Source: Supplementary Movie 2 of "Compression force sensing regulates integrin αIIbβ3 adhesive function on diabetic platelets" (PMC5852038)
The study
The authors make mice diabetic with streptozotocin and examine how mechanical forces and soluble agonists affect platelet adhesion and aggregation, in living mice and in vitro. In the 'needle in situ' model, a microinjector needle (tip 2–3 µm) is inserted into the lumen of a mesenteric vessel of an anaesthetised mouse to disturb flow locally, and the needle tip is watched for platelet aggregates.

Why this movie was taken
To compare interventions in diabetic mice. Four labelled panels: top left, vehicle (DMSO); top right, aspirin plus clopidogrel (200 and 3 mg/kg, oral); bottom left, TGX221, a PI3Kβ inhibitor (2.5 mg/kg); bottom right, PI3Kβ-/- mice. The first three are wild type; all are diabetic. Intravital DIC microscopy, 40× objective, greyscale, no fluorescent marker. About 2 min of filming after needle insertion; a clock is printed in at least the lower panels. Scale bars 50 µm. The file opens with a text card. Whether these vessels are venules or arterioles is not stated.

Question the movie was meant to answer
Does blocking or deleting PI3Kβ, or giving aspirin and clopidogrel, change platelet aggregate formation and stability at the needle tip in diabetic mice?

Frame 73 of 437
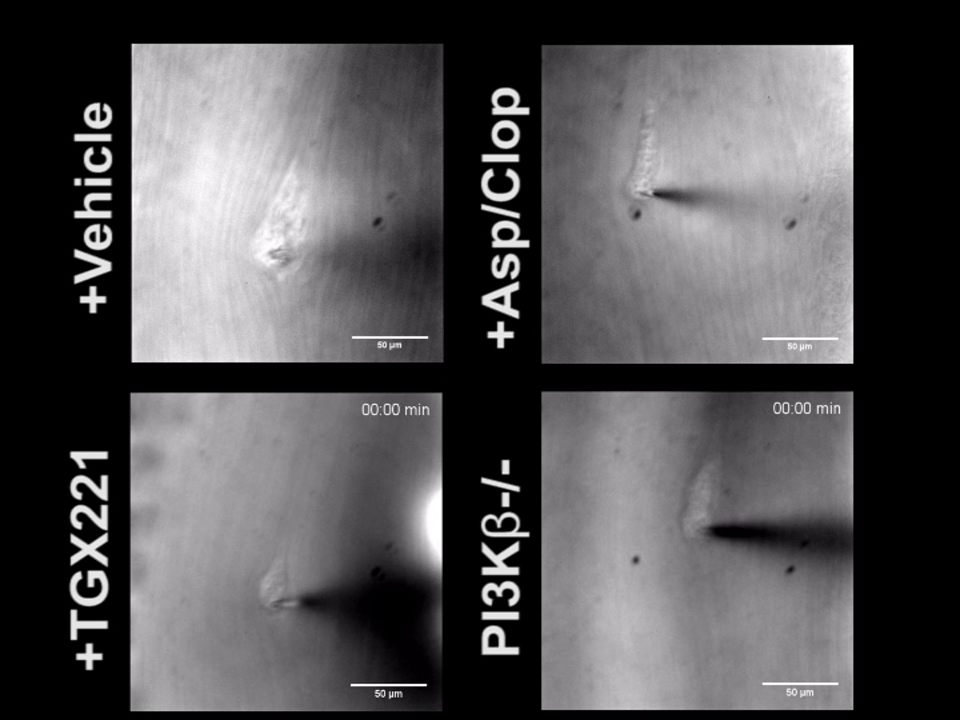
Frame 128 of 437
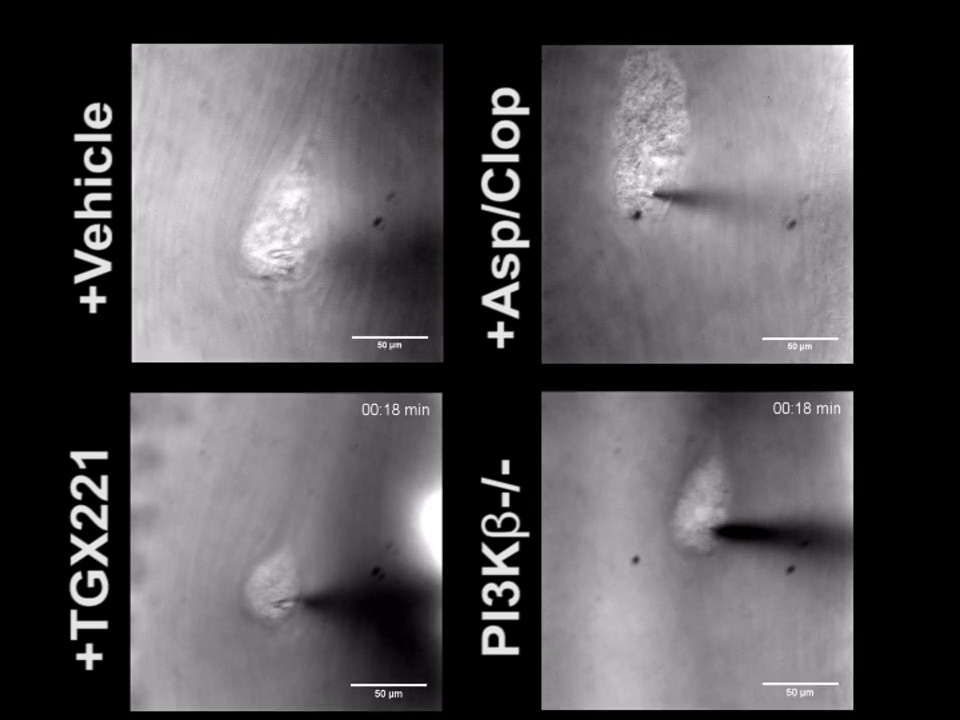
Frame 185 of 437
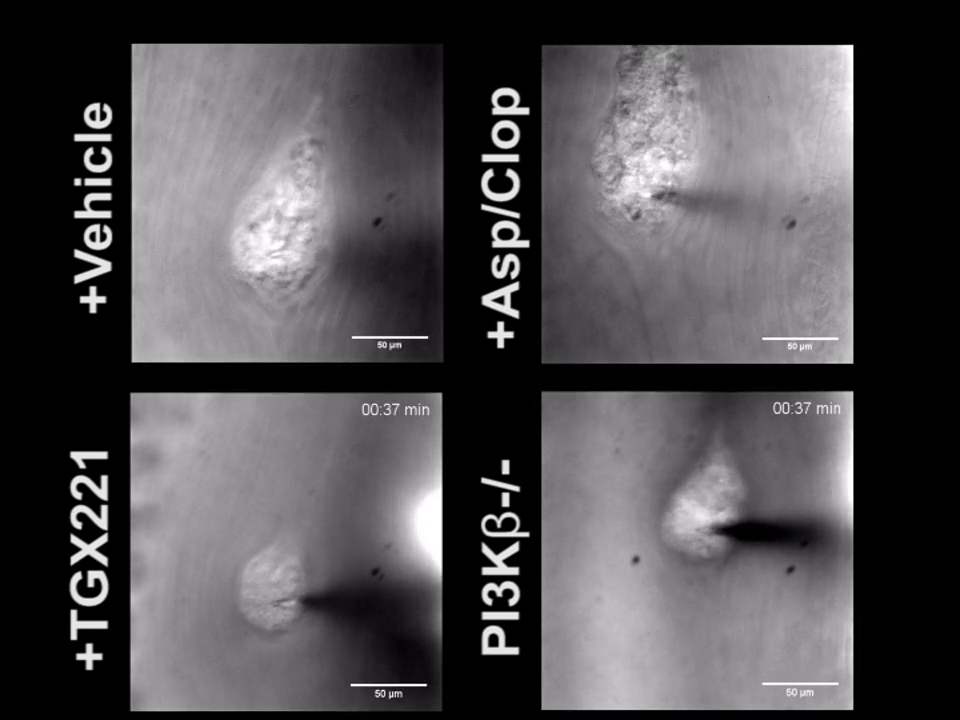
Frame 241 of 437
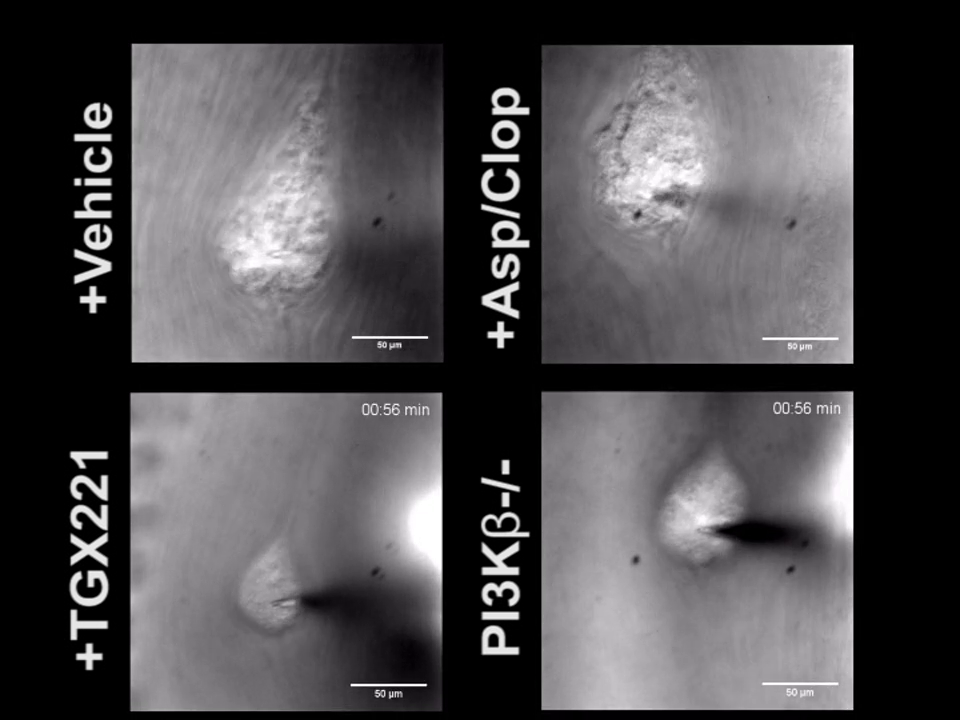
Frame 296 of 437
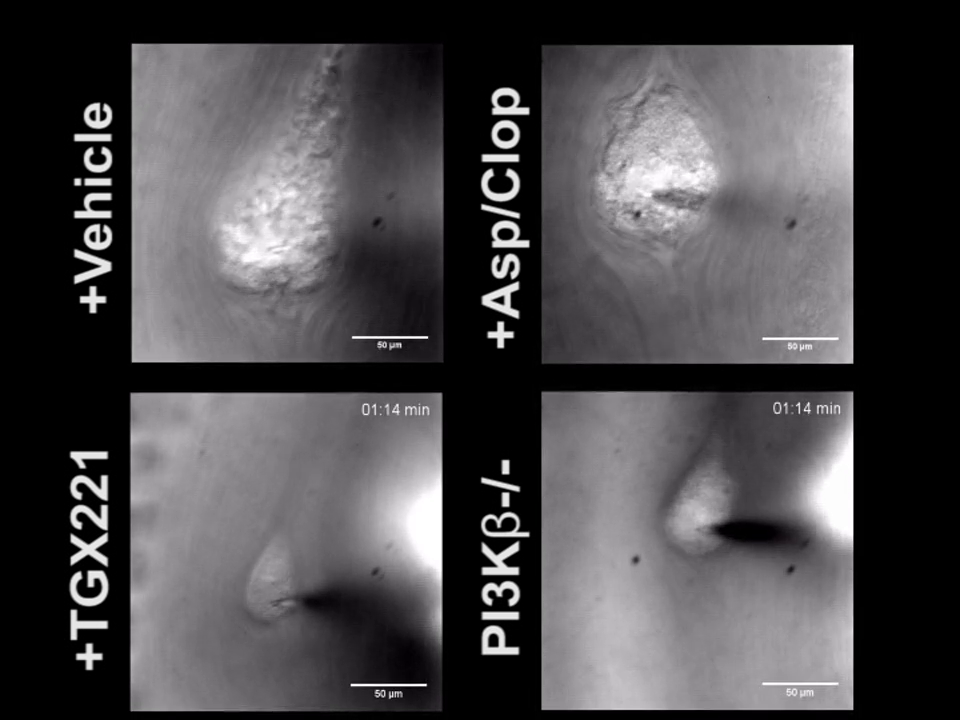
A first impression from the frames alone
Two PI3Kβ-deficient aggregates of different size turn from gain to loss at nearly the same time. Seen: the TGX221 aggregate levels off near 40 µm and the knockout's near 55-60 µm, yet both stop growing at about 00:45-00:56 and are shrinking by 01:02-01:14. If drag on a growing obstacle alone set the limit, turnover should follow size and local flow rather than clock time. Inference: a timed change inside the platelets, such as fading of an early PI3Kβ-independent integrin signal, may end retention. Two vessels could coincide by chance, the zero of each clock relative to insertion is unknown, and Movie 1's non-diabetic aggregate also rises and falls.

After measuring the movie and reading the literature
PI3Kβ-deficient platelet clumps peak near one minute
In diabetic mice lacking PI3Kβ activity, both filmed platelet clumps on a needle tip grew for about 45–60 seconds and then shrank; the paper already plots this rise and fall, and two clumps of similar size cannot show that a timer inside the platelets causes it.

The test that the timer idea needs, turn time against size and flow in many vessels, cannot be run here. There are two PI3Kβ-deficient vessels, no flow data, and aggregates already present when the clock starts.

Platelets gather on a needle tip in a mesenteric vessel. In diabetic mice with PI3Kβ inhibited (TGX221) or deleted, 2 of 2 filmed aggregates grow and then shrink. TGX221 peaks at 42–48 s by every usable measure. The knockout peaks at 51–57 s by threshold area, upstream front and width, with a plateau from about 33 to 62 s. Other knockout measures gave 28, 42, 59 and 66 s; apart from the 59 s right edge, these came from outlines or tracks that visibly failed. Kymographs show two smooth spindles. Fixed spots stay put and the spreading glare never reverses. The size gap is modest, 38 against 42 µm automatically and about 47 against 57 µm by eye, so the pair cannot separate a time limit from a size limit.

The fall is not confined to PI3Kβ loss: 1 of 1 non-diabetic aggregate falls too, turning between about 57 and 80 s depending on the measure. But 0 of 3 diabetic aggregates with PI3Kβ intact show a clear early fall. Vehicle is still rising at 118 s, the Movie 1 diabetic aggregate levels off late, and aspirin/clopidogrel stays flat with a small final dip. This supports the authors' conclusion that PI3Kβ stabilises diabetic aggregates; it does not show a clock.

The paper already plots the effect. Means in Fig. 7d,e are highest at the 60 s sample, with TGX221 nearly level from 30 s, and lower from 90 s. The text checks s the 'peak growth time' and reports reduced stability. Non-diabetic venules are highest at 60–90 s, followed by loss that the authors place in the outer shell.

The best explanation is that capture outpaces detachment for about a minute, after which a weakly held shell is lost. This cause is inferred; neither rate was measured. It fits published work in which PI3Kβ loss makes aggregation reversible. One lead favours the clock: with TGX221, force-probe adhesion falls after about 50 s in mouse and 75 s in human diabetic platelets.

Verdict: observation confirmed in 2 of 2 aggregates and already in the paper; the timer is not supported, though not excluded.

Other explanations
1. Timed fading of a PI3Kβ-independent integrin signal (first reader). For: 2 of 2 vessels turn 5–12 s apart; both group means are highest at 60 s; with TGX221, force-probe adhesion of diabetic platelets starts like vehicle and falls after about 50 s (mouse) or 75 s (human). Against: the non-diabetic aggregate also turns; diabetic vehicle and wild-type means have a local maximum at 60 s and arterioles peak at 30 s, though with overlapping error bars; platelets join at different times, so a clock in each would not obviously turn the whole mass. About 10%.
2. Size or drag limit. For: the two peak sizes differ by only about 10–25%, so similar turn times do not argue against it. Against: both aggregates shrink well below their peak instead of holding steady. About 10% as sole cause.
3. Change in flow, tone or needle position. For: glare grows at the right in both panels; flow was not measured. Against: glare does not reverse at the turn, fixed spots stay put and the retreat is smooth. About 5%.
4. Coincidence in two chosen vessels: not excluded by the movie; group means agree only at 30 s sampling.

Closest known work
Nearest: PMC5852038 (source; passages opened): same experiment, peak and decline as group means. Left over: only the near-match of turn times in two individual vessels at finer than 30 s sampling.
PMC9604507 (review; passages opened): PI3K is needed to perpetuate integrin activation; TGX-221 added to ADP- or collagen-induced aggregates causes disaggregation and reverses fibrinogen binding; PI3Kβ deficiency gives smaller arterial thrombi and reversible aggregation. Same principle; the passages read concern agonist-driven aggregation, not a needle in diabetic mice.
PMC6763557 (review; passages opened): loosely held surface platelets over a weakly activated core in shear gradients. No PI3Kβ or peak timing in the passages read.
PMC13004377 (abstract opening only; not opened): model of three-stage arterial thrombus dynamics.

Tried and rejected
Could not be run: turn time against peak size, wall shear or true insertion time (two vessels, no flow data, aggregates already present at 0:00).
Radial contours failed on most of the knockout and locked onto inner texture in the non-diabetic panel before about 70 s and after about 105 s; I no longer use them for non-diabetic timing.
Texture masks suit the three large rough aggregates; they overestimate area in the smooth ones, include needle shadow, and break up in the knockout (28 s peak, wrong outline). The aspirin/clopidogrel aggregate leaves the top of the frame early, so its area is a lower bound there.
Threshold outlines in TGX221 include background late. The TGX221 right-edge track (118 s) jumps late; the knockout left edge is stuck at about 30–60 s; the non-diabetic front (107 s) is affected by a step near 68 s.
My first draft said the Movie 1 diabetic aggregate keeps growing throughout; measured, it levels off late.

